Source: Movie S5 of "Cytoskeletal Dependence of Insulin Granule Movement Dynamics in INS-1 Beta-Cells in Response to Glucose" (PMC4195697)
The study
The authors film fluorescent insulin granules close to the plasma membrane of cultured INS-1 pancreatic beta-cells, at low and high glucose, and use drugs acting on microtubules or actin to test what each cytoskeleton contributes to granule motion.

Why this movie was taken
It is the microtubule-stabilisation condition. Cells express proinsulin-eGFP, which labels insulin granules (bright spots, shown in grey), and were treated with 2 µM taxol, a drug that stabilises microtubules, for 30 min before imaging or glucose addition. Left panel, labelled Low Glucose: basal, 2.8 mM. Right panel, labelled High Glucose: stimulated, 20 mM, with taxol still present; stimulated cells were imaged between 3 and 20 min after glucose addition. Whether both panels show the same cell is not stated. Live TIRF microscopy at 37 °C, showing only about the 150 nm nearest the membrane. Acquired at 19 frames per second, played at 5x real time; whether the file keeps every acquired frame is unsure. No clock or scale bar.

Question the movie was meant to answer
How do insulin granules near the membrane move in taxol-treated cells at low and at high glucose?

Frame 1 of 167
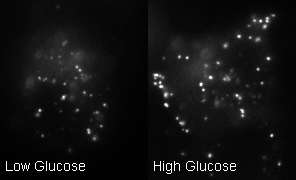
INS-1 beta-cells store insulin in dense-core granules, which move along microtubules and through a cortical actin meshwork before tethering and docking at the plasma membrane. Kinesin-1 is the best-supported microtubule motor, while dynein's part is largely untested in beta-cells (PMC9305484). Glucose metabolism closes KATP channels, and the resulting depolarisation admits calcium that triggers fusion. In other beta-cell work, high glucose also raises microtubule turnover, and taxol inhibits glucose-stimulated secretion (PMC9305484); how much cortical actin changes is disputed (PMC10861521, PMC10641669). Taxol should block turnover while leaving the polymer as a track, so the experiment asks whether granule motion near the membrane, and its response to glucose, needs dynamic microtubules or merely their presence.

Both cells hold a sparse population of proinsulin-eGFP granules within the evanescent field. The sharp, bright puncta are probably granules close to the membrane, while the dimmer ones probably lie deeper, though cargo load also affects brightness. The diffuse patches may be out-of-focus granules or deeper proinsulin-containing compartments. At high glucose, more bright granules are visible, with groups along one flank and in a far corner of the cell, perhaps where the footprint narrows. The granule patterns of the panels do not match, so they probably show different cells and I would not credit glucose with this difference. A single frame cannot separate tethered granules from travelling ones.

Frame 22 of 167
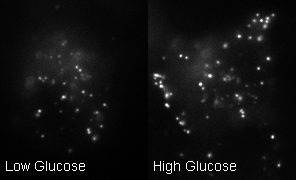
Most granules in both taxol-treated cells stay confined near the membrane, shifting by no more than about their own width. This fits tethering or caging, probably by docking proteins and cortical actin, with stable microtubules nearby not enough to set most of them travelling. The low-glucose granules keep almost the same arrangement, apart from slight rearrangement within a small cluster.

At high glucose one granule travels. A dim blur just above the lower flank cluster hardly moves at first, then glides toward the cluster by about two of its own widths in roughly the last 0.3 s of the interval, brightening and sharpening as it goes. It is probably carried along the cortex and toward the membrane at once, as motor delivery could do. Other granules only jostle: two neighbours in the upper part of the cell draw closer, a tight group low in the cell opens into three resolvable granules, and an isolated granule near the opposite edge lurches by about its width and partly returns. In the far corner a sharp granule appears beside where there was only a dim blur, probably by moving closer to the membrane.

No bright granule shows the loss or spreading of cargo expected at fusion. The interval is probably about a second if all frames were kept, too short to judge secretion.

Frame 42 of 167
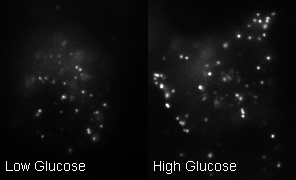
At high glucose with taxol, a minority of granules now travel short distances while most stay confined, so stabilised microtubules do not freeze the cortical pool. The clearest mover leaves a blurred pair near the far corner and travels steadily outward by about two of its own widths, leaving a dimmer granule behind. The granule that was running toward the lower flank cluster advances by a little more than its width, still brightening, then nearly stops beside the cluster; arrival followed by arrest suits capture at the membrane. Higher on the flank, a small granule edges away from a bright neighbour toward the cell interior. Near the cell centre a bright granule creeps toward a fainter one until the two overlap, while the brightest granule nearby steps about one width the other way and stays there.

These shifts could be motor-driven steps along stable microtubules or actin, or granules carried by a yielding cortical mesh; the tracks are not labelled, so I cannot choose. The overlap is probably close apposition, not granule-granule fusion.

The low-glucose granules barely rearrange, consistent with tighter tethering, although the cells may differ. I see no clear exocytosis in either panel.

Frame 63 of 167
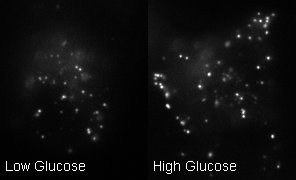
In the taxol-treated high-glucose cell, granules are exchanging in depth as well as sideways, while most stay confined. The small granule that edged off the flank toward the interior loses most of its brightness within about 0.4 s, without a flash or spreading halo, and a dim blur remains at its place. A granule on the approach to the far corner dims and blurs as it drifts cornerward, and the granule that had just arrived beside the lower flank cluster fades more slowly. All three probably withdraw deeper into the evanescent field; the lasting blur favours that over fusion, though slow cargo loss cannot be excluded.

The fastest traveller so far is a faint granule near the cell centre. It leaves the side of the brightest granule there and covers more than two of its own widths, most of that in about a tenth of a second, then stops just above the overlapping pair. So quick a dash in one direction suits a motor better than slow cortical drift. In that pair the fainter partner first becomes resolvable, which supports apposition rather than granule-granule fusion, then dims to a faint shoulder.

The earlier corner mover continues outward by about one width and slows. The low-glucose granules shift only slightly, with two faint ones drawing nearer, consistent with continued tethering.

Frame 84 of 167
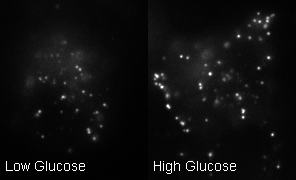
Closely packed granules in the taxol-treated high-glucose cell are separating and regrouping, which shows that neighbours remain distinct granules even when they overlap. Near the cell centre, the fainter partner that had dimmed to a shoulder brightens again within about half a second, so the one bright spot resolves into two granules of comparable brightness, and they stay resolved. The partner probably rose back toward the membrane; neither granule flashes or spreads, so I see no fusion there.

Elsewhere, two interior granules draw closer, a granule at the upper end of the flank group separates slightly from its neighbours and sharpens, and an isolated granule near the opposite edge creeps along that side by rather more than half its width. The cell as a whole does not drift over this interval, so these shifts suggest local tugging by motors or actin, or motion within loose tethers.

The low-glucose granules keep their arrangement, with one exception. In an overlapping pair near the top of the cell, the lower granule loses its sharp core within about two frames, leaving its partner and a weak haze. This is the most fusion-like change so far, but there is no flash or spreading ring and the haze stays put, so a sudden withdrawal from the membrane fits at least as well.

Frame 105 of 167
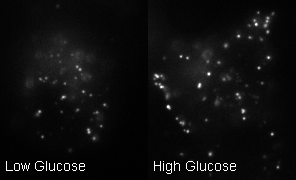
A granule at the far corner of the taxol-treated high-glucose cell makes a short run and then stops. It leaves the terminal cluster and moves steadily toward the cell body by about two of its own widths in some 0.6 s, then stays within a fraction of its width for the second half of the interval, sharp and bright. Steady travel followed by arrest fits a brief motor-driven run and recapture by a tether or cortical mesh, although the track is unknown. It runs opposite to the earlier outward mover, so transport here is not all outward.

Near the cell centre, the two granules I said stayed resolved now close up and shift their orientation until they overlap, without either being lost. Their separation was therefore temporary, as in loosely held neighbours. The faint granule above moves away from its bright neighbour. One flank granule dims and blurs, probably by retreating deeper.

The low-glucose granules remain largely confined, and neither panel shows clear exocytosis.

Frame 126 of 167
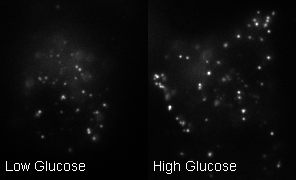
Granules in the taxol-treated high-glucose cell now move out and spring back, so loose confinement still leaves them room. The far-corner granule that had stopped did not stay captured: within about half a second it goes back toward the terminal cluster by nearly two of its widths, along the line it came by, then turns again and ends close to where it began. Retracing one line suits opposing motors on a single track, or an elastic tether or mesh. On the flank, an isolated bright spot lurches inward by about one and a half widths, recoils most of the way within a fraction of a second and settles with a changed elongation. It probably holds two unresolved granules, pulled and released together.

In a close pair on the interior side, the partners barely move for most of the interval. Then the upper granule steps away by nearly its own width in about 0.2 s and brightens, so it probably also came closer to the membrane. A sudden step after a pause could be a brief motor pull or release from a tether.

Near the cell centre, the overlapping pair separates again and swings into a new alignment. The lower granule then dims quickly but persists without a spreading halo. It probably tilted or retreated deeper, although partial cargo release is not excluded.

The low-glucose granules remain almost fixed, and neither panel shows a clear fusion event.

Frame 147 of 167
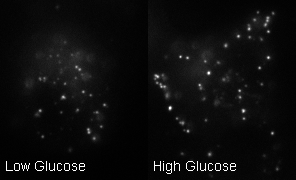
In the taxol-treated high-glucose cell, a granule makes the clearest directed run since I began following individual granules. The bright far-corner granule that earlier left the terminal cluster, went back and returned now sets off toward the cell body. It travels more than three of its own widths, most of that in the first 0.6 s or so, then slows to a creep beside a dimmer granule. Pause, run and slowing suit motor transport meeting resistance or partial recapture, and show that stabilised microtubules still permit it, though the track could also be actin.

Near the cell centre, the lower granule of the overlapping pair regains its brightness, then dims again and swings sideways. That reversal argues against the partial cargo release I left open and favours bobbing in depth on a loose tether. The granule on the approach to the far corner, which dimmed and blurred earlier, has likewise brightened again, so it too had withdrawn rather than emptied. On the flank, an elongated spot resolves into two granules.

The low-glucose granules show only small changes in spacing within two pairs. I see no clear fusion in either panel.

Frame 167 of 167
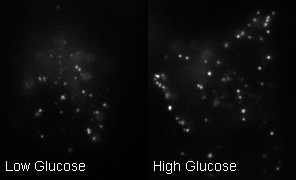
The far-corner granule of the taxol-treated high-glucose cell makes another run toward the cell body, so its transport is episodic. It covers more than two of its own widths within the first third of the interval, then halts beside a bright neighbour, leaving the dimmer granule it had crept up to. It dims and blurs while travelling and stays soft for a while after stopping, then partly sharpens. It was therefore probably lifted deeper, off its tether, and settled part of the way back. Repeated runs in one direction suit a motor on a persistent track, but microtubule and actin remain indistinguishable.

Over the same interval a granule at the base of the terminal cluster slides out by about one and a half widths, dims slightly, then returns to its starting place. That full return suits an elastic tether or cage, or opposed motors.

A nearby granule on the approach to that corner gradually dims and softens, probably retreating again. In the near-centre pair, the lower granule brightens again as the partners swing around, further supporting a loose tether.

The low-glucose granules stay confined, apart from small shifts among faint ones. Stable microtubules thus coexist with pauses, brief runs and depth changes, but these few seconds show no clear fusion, and two possibly different cells cannot establish a glucose effect.

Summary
INS-1 cells move insulin granules along cytoskeletal tracks and tether them beneath the membrane until calcium triggers fusion. Taxol stops microtubule turnover but should leave the tracks; in the same study's movie of a growing-end marker (EB3), moving comets are plain in untreated cells and absent after taxol. If every frame was kept, the movie covers about 9 s.

In the low-glucose cell, most granules kept their arrangement throughout, consistent with tethering or caging. A few faint ones shifted, and one member of an overlapping pair abruptly lost its core (about 4 s, frames 76–78), by withdrawal or perhaps release.

In the high-glucose cell most granules were also confined, but a minority travelled. One glided to the lower flank cluster while brightening (frames 13–31), one moved outward in the far corner (mainly frames 30–60), and a faint one dashed near the cell centre (frames 55–61). Another left the terminal cluster (frames 82–94), paused, went back and returned (frames 104–126), then ran twice toward the cell body (frames 126–138 and 148–153). Other granules dimmed and recovered, probably by changing depth, and close neighbours separated and regrouped. These movements fit motors or a yielding cortex acting on loosely tethered granules. The slow overall fade, by a quarter to a third, is probably bleaching. I saw no clear fusion in either panel.

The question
With taxol, near-membrane granules are mostly confined at both glucose levels. At low glucose followed granules typically ranged over about 0.3 of their width in 50 frames (2.6 s); at high glucose about 0.5, with a minority covering more than one and a half. Frames 1 and 167 show the persistent arrangements, frames 13–31 and 30–60 the early movers, and frames 126–153 the clearest inward runs.

The movie answers the descriptive question partly. Stable microtubules do not abolish movement at high glucose. The study's untreated and nocodazole movies show the same order, more motion in the high-glucose panel than in the low, so the difference is not peculiar to taxol; with one cell per panel it cannot be credited to glucose. Nor can the movie show how much taxol slows granules; in other INS-1 work it markedly suppressed their motion (PMC10731264). Taxol also inhibits glucose-stimulated secretion (PMC9305484), but a few seconds without clear fusion do not test that here.

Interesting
1. One far-corner granule goes in, out and in again along the same line (frames 82–126), and another there moves outward. One track with opposing motors would do this, as would an elastic tether. The reversals are clear; the mechanism is a guess. Label microtubules and actin, then inhibit kinesin, dynein or myosin separately.

2. Near the cell centre, two granules overlap, separate and change alignment, while one dims and recovers more than once (frames 42–167). They could share a flexible tether, or simply be neighbours in one cortical cage. I am confident of the regrouping, less so that they are linked. Two-colour granule labelling, correlated-motion analysis and tether-protein depletion would test this.

3. Sideways travel and depth seem coupled. The flank granule brightens and sharpens as it arrives (frames 13–31), while the inward runner dims and blurs as it leaves and stays soft after stopping (frames 148–167). Release from the membrane may precede transport, with recapture ending it. I am moderately sure of the depth changes, though motion blur could contribute during the run. Multi-angle TIRF with a docking-protein marker such as syntaxin-1 would test this.

